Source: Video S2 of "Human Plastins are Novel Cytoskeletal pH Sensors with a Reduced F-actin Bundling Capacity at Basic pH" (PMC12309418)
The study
The authors ask whether pH affects how human plastins 2 and 3 (PLS2, PLS3), proteins that cross-link actin filaments, bind and bundle actin, using purified proteins and cultured cells.

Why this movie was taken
It is one of three example movies (S1-S3) of single filaments growing and meeting in the presence of PLS3, used to look at filament orientation. There are no cells: purified rabbit skeletal muscle actin (1.5 µM) polymerises with 50 nM PLS3 in a coated chamber at pH 7.0, imaged by TIRF microscopy. Magenta is TRITC-phalloidin, which labels filamentous actin; PLS3 is not labelled. Newly grown barbed-end segments can look dimmer because phalloidin binds slowly. Overlays: circles mark pointed ends, arrowheads mark growing barbed ends; white and yellow distinguish two individual filaments. Single panel; printed clock 0 to 345 s, 24 frames (about 15 s apart if evenly spaced); recording began about 2 min after mixing. Scale bar 5 µm.

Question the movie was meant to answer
How do the two marked filaments grow, do they associate when PLS3 is present, and if so in what relative orientation?

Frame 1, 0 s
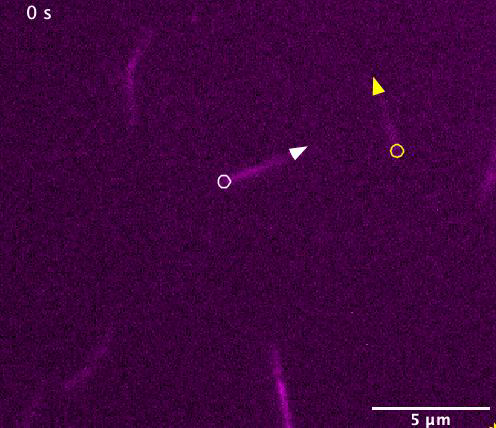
Actin monomers are assembling into polar filaments here, with PLS3 available to link them. Monomers add fastest at the barbed end and slowly at the pointed end. PLS3 carries two actin-binding domains in one polypeptide, so a single molecule can hold two filaments close together. Because every filament has a direction, a linked pair may be parallel or antiparallel, and following which end grows reveals which. PLS3 is unlabelled, so its action can only be inferred from filaments staying together.

At this point, about two minutes after mixing, the filaments are short, sparse and separate. The white-marked filament spans roughly 4 µm and the yellow-marked one about 3 µm, plausible for growth of some tens of nm per second, the rate expected from known actin kinetics at 1.5 µM. TRITC-phalloidin is stronger near the white filament's pointed end and fades toward its barbed end, as expected if the newest actin has bound less phalloidin. The yellow filament is faint throughout, perhaps because it is younger or lies farther from the glass.

The two lie nearly perpendicular, several micrometres apart, so PLS3 cannot yet be bridging them. The white barbed end points toward the yellow filament's flank, so continued elongation could bring them into contact.

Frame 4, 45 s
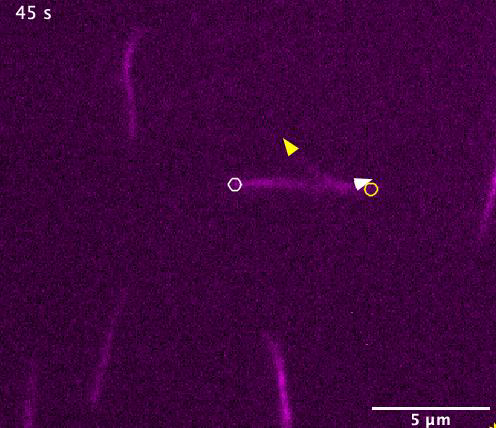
The two filaments have met with opposite polarity. Their barbed ends now point in roughly opposite directions, and the white tip lies beside the yellow pointed end. They were still apart at 30 s, so contact came within the last 15 s. The signal runs together over about 1.5-2 µm next to the yellow pointed end, while the faint, newer barbed segment of yellow splays away, so only part of its length is aligned.

Growth alone did not bring them together. The yellow filament drifted and swung toward white, and white also bent and pivoted, probably by thermal motion of loosely held filaments. Meanwhile white lengthened from about 3.8 to 5.8 µm, near 45 nm/s and close to the expected barbed-end rate; yellow gained about 1 µm, less certainly.

PLS3 could be starting to bridge the overlap, but a chance crossing looks the same. Staying together, or zipping up the free segment, would favour cross-linking.

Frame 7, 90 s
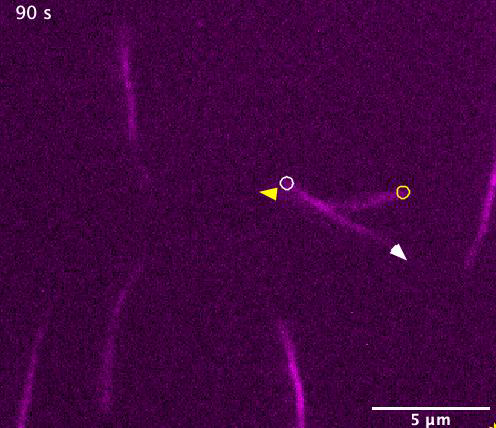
The two filaments have stayed in contact for another 45 s, still antiparallel, but their register has changed. Yellow's barbed segment, which splayed away at 45 s, swung onto white by 60 s, while yellow's pointed segment peeled off, leaving a Y. Traced through the contact, the two pointed ends were about 5.8 µm apart at 45 s, 6.9 µm at 60 s and 5.3 µm at 75-90 s. Barbed-end growth cannot change that spacing, so the filaments slid along each other or let go and re-bound.

Remaining joined while both shift and pivot favours PLS3 bridging over a chance crossing, though surface confinement could contribute. From 75 s the register holds, yet the fork backs off: the shared stem at white's pointed end shortens from about 2.6 to 1.9 µm, still brighter than either arm, as expected from two filaments side by side. Links are probably few and readily released.

Yellow grew to roughly 6.1 µm (near 40 nm/s), and its faint tip is marked beyond white's pointed end, so contact has not blocked elongation. White's marked length stays near 6 µm, but its tip is too faint to say that it paused.

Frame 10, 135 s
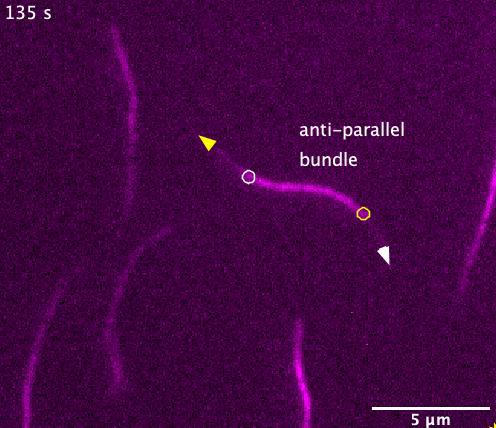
The two filaments have zipped into one antiparallel bundle, which strengthens the case for PLS3 cross-linking over a chance crossing. The paired stem lengthened from about 2 µm to 3.6 µm by 105 s, and by 120 s it spanned the full 5 µm or so between the two pointed ends. Closure at roughly 100 nm/s outpaces barbed-end growth, so existing arms came together. Probably each new PLS3 bridge held the filaments close enough at the fork for thermal motion to allow the next.

The pointed ends stayed about 5 µm apart along the filaments, so there was little net sliding. The bundle then bent as a unit without splitting, and its brightness fits two filaments side by side.

Both barbed ends keep growing outward, leaving faint single-filament tails of roughly 2 µm. Each filament gained about 1-2 µm in 45 s, so bundling has not stopped elongation. Because the pointed ends limit the overlap, this growth lengthens the tails rather than the paired region.

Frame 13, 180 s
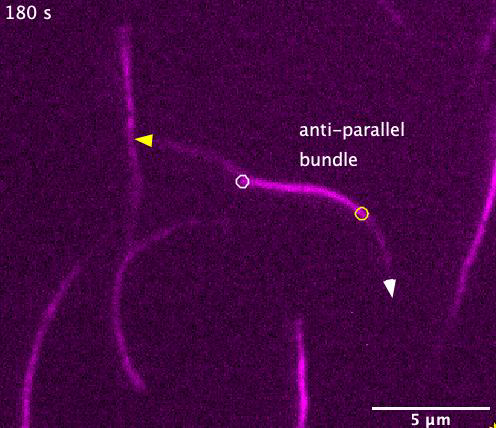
The antiparallel bundle holds steady while both filaments keep elongating from their free barbed ends. Its paired length stays near 5 µm and the pointed ends keep their spacing, so there is still no detectable sliding or unzipping. PLS3 cross-links are probably numerous enough that individual ones can let go without the pair separating.

The bundle relaxes from an S-bend into a gentle arc by 150 s, then barely changes shape, while yellow's single-filament tail swings and bows. This suggests that pairing has stiffened the overlap, although attachment to the surface could also steady it.

White's tail grows steadily from about 2.4 to 3.8 µm, near 30 nm/s. Yellow's grows from about 2.7 to 4.9 µm, but its tip is too faint at 135-150 s for a reliable rate. Both tails are easier to see, consistent with phalloidin slowly filling newer actin.

Yellow's tip now reaches the flank of an unmarked filament, nearly perpendicular to it. They may be touching, but have not aligned.

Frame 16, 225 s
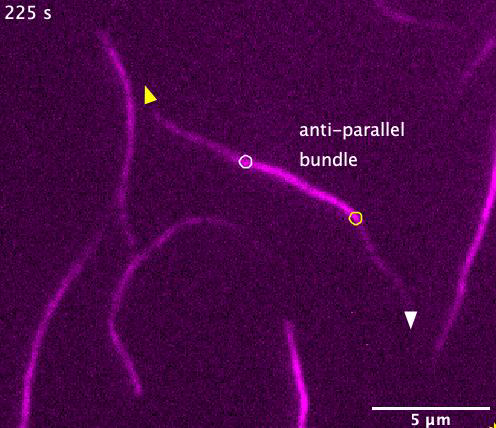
The antiparallel bundle stays closed while moving as a unit, and both filaments continue to extend from their free ends. By 195 s the arc straightens as white's pointed end swings about 1 µm while yellow's pointed end hardly moves. The paired region remains near 5.2 µm, again without clear sliding or fraying. Staying paired through this movement fits many PLS3 bridges sharing the load, and also argues that the surface is not rigidly fixing the bundle.

Yellow's barbed tip swung off the unmarked filament by 195 s and has not aligned with it, so any contact was brief. Their nearly perpendicular meeting probably offered too little overlap for several PLS3 links to form; no lasting link is visible.

White's tail lengthens steadily from about 3.8 to 5.4 µm, near 35 nm/s, so its barbed end remains free to add actin. Yellow's reaches about 5.6 µm, a smaller gain, but its faint, bending tip makes any slowing uncertain.

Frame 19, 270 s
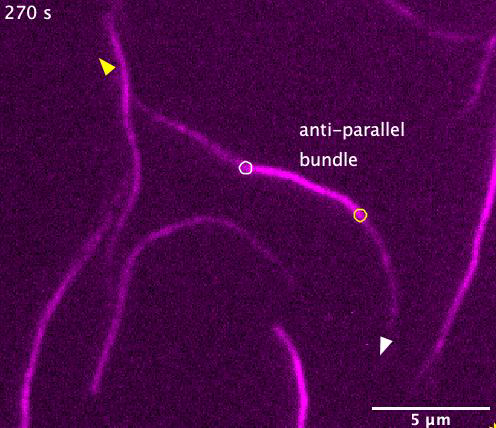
The antiparallel bundle persists as one unit while both barbed ends keep adding actin beyond it. The pointed ends remain about 5.2-5.3 µm apart, with no clear sliding or fraying as the bundle flexes. After about two and a half minutes fully zipped, the overlap is probably maintained by many PLS3 bridges, individually able to exchange.

White's tail lengthens from about 5.4 to 6.4 µm, near 25 nm/s, and curls as one smooth arc, as expected for a long, flexible single filament. The slight slowing is within the uncertainty of its faint tip, though depletion of free actin could contribute.

Yellow's marked tip has crossed the unmarked filament, making its tail nearly 8 µm, from about 5.6; because the newest part cannot be seen separately, that gain is tentative. The tail now meets this filament more obliquely than at 180 s, a geometry allowing more overlap for PLS3. No stable pairing is evident yet, so this could be a simple crossing.

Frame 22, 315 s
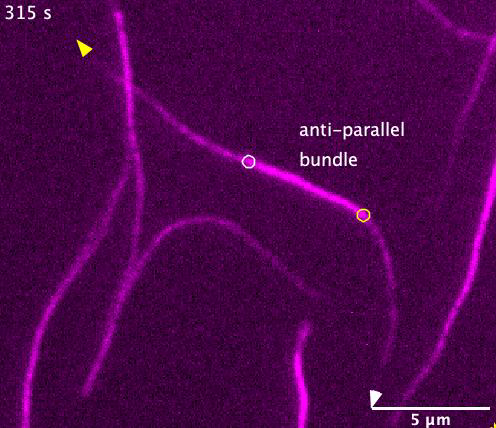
The antiparallel bundle remains closed while both filaments keep growing outward, so stable pairing and barbed-end elongation still coexist. The bundle relaxes from a gentle arc to nearly straight, with its pointed ends still about 5.4 µm apart, so there is again no detectable sliding or fraying.

White's tail lengthens from about 6.4 to 8.6 µm by its marked tip, roughly 50 nm/s, or nearer 30 nm/s by the part clearly visible, so actin depletion is not evident. Yellow gains about 1 µm, and its faint tip now emerges beyond the unmarked filament, confirming that it crossed. The two stay crossed at about 45°, without zipping; too few PLS3 bridges may form there.

The unmarked filament does align with two other neighbours, which it meets at shallower angles of about 20-30°. Its lower arm, which lay apart from the leg of an arched filament at 270 s, joins that leg by 285 s, and their fork then closes by about 1 µm. A second neighbour, growing up toward it, reaches its flank and runs alongside. Earlier growth gives the polarity: the unmarked filament has extended downward, while the arch and the second neighbour have extended upward from their lower ends, so both new pairings are antiparallel.

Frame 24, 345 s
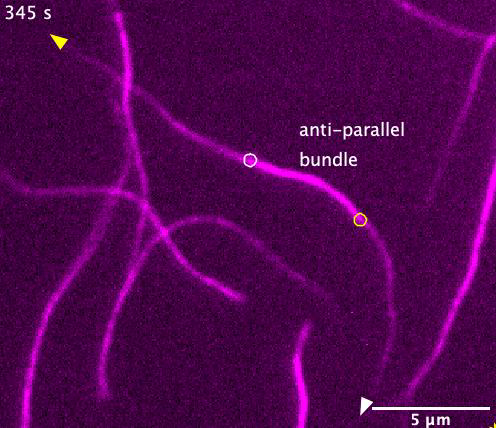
The antiparallel bundle lasts to the end of the recording, with both filaments still growing from free barbed ends. Its paired part bends from nearly straight back into an S, yet its contour stays near 5.4 µm, so the filaments neither slide detectably nor fray. That is about 225 s fully zipped, best explained by many PLS3 bridges that flex together and are replaced as individual ones release.

Yellow's tail gains about 1 µm to roughly 10 µm, near 35 nm/s, and its barbed segment is now plainly visible past the unmarked filament, which it still only crosses. White's visible tail lengthens by about 0.8 µm, though its marked tip advances less.

The unmarked filament keeps its two antiparallel pairings. It shares roughly 2 µm with the arch's leg, now brighter than either arm, and the second neighbour's faint tip shows beside its flank about 2 µm beyond their fork.

A filament over 10 µm long appears across these filaments by 330 s. Growth could not produce this in 15 s, so it probably settled from solution. Its free end swings by 345 s while the crossings hold without zipping, perhaps because crossing angle limits bridging.

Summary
Actin monomers add mainly at barbed ends, while PLS3, with two actin-binding domains, can link neighbouring filaments. At 0 s the two marked filaments were about 3-4 µm long and separate. They met by 45 s with opposite polarity, through drift and bending as well as growth. At first only short stretches paired, and the register shifted by more than 1 µm as one arm swung in and the other peeled away, leaving a Y at 60-90 s. The fork then closed, and by 120 s the pair was zipped along the full 5 µm or so between the pointed ends, probably as each bridge made the next more likely.

The bundle stayed closed through 345 s while bending repeatedly, without clear sliding or fraying. Both barbed ends kept growing outward, leaving single-filament tails of roughly 9-10 µm. The filaments reached about 14 and 15.5 µm, averaging 30-36 nm/s, somewhat below the roughly 40 nm/s expected at 1.5 µM actin. Absolute lengths may be off by about 15%, because the printed scale bar of Video S4, which includes this field, does not quite match. Pointed-end positions fixed the overlap, so growth lengthened only the tails. Late on, an unmarked filament formed two further antiparallel pairings with neighbours.

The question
Both filaments elongate from their barbed ends, associate, and form a stable antiparallel bundle. The movie answers this clearly for this pair: separate at 0 s, touching at 45 s, partly paired at 90 s, zipped by 120 s, and still paired at 345 s with marked barbed ends pointing outward from opposite ends. Fading toward each growing tip and the brighter overlap support the reading. Video S4 follows the same bundle for about 210 s longer, and it is still closed.

PLS3's role is answered only partly. It is unlabelled, and this movie has no control without PLS3, though zipping and lasting cohesion make cross-linking the best explanation. One chosen pair cannot show a polarity preference: companion movies S1 and S3 show parallel and mixed bundles, and cryo-EM found that PLS3 (T-plastin) bridges parallel and antiparallel pairs about equally often (PMC9478642). A single pH cannot show pH dependence.

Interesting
1. *Early pairing is reversible and can change register.* The contour between the pointed ends went from about 5.8 to 6.9 to 5.3 µm between 45 and 75 s, far faster than growth allows, but after 120 s nothing opened. A few bridges may slip or release easily, whereas many hold. The rearrangement is clear; the cause is a guess. Labelled PLS3 with single-molecule dwell times, across PLS3 concentrations, would test it.

2. *Contact does not guarantee zipping, and angle may matter.* Yellow's tail crossed an unmarked filament at about 45-60° and had not aligned with it by 345 s, yet that same filament aligned with two neighbours met at about 20-30°. Surface attachment, scarce PLS3 or filament age could also explain this. I am fairly confident of the observation, not the reason, with so few cases. Many crossings could be scored by angle and filament age, with and without PLS3.

3. *The bundle bends without sliding or fraying.* It flexes between arcs, S-bends and near straightness while its pointed ends stay 5.2-5.5 µm apart along the contour. PLS3 links may be compliant or exchange quickly. Confidence is moderate, because sub-resolution slip would be missed. Shape-fluctuation analysis, and FRAP of labelled PLS3, would help.

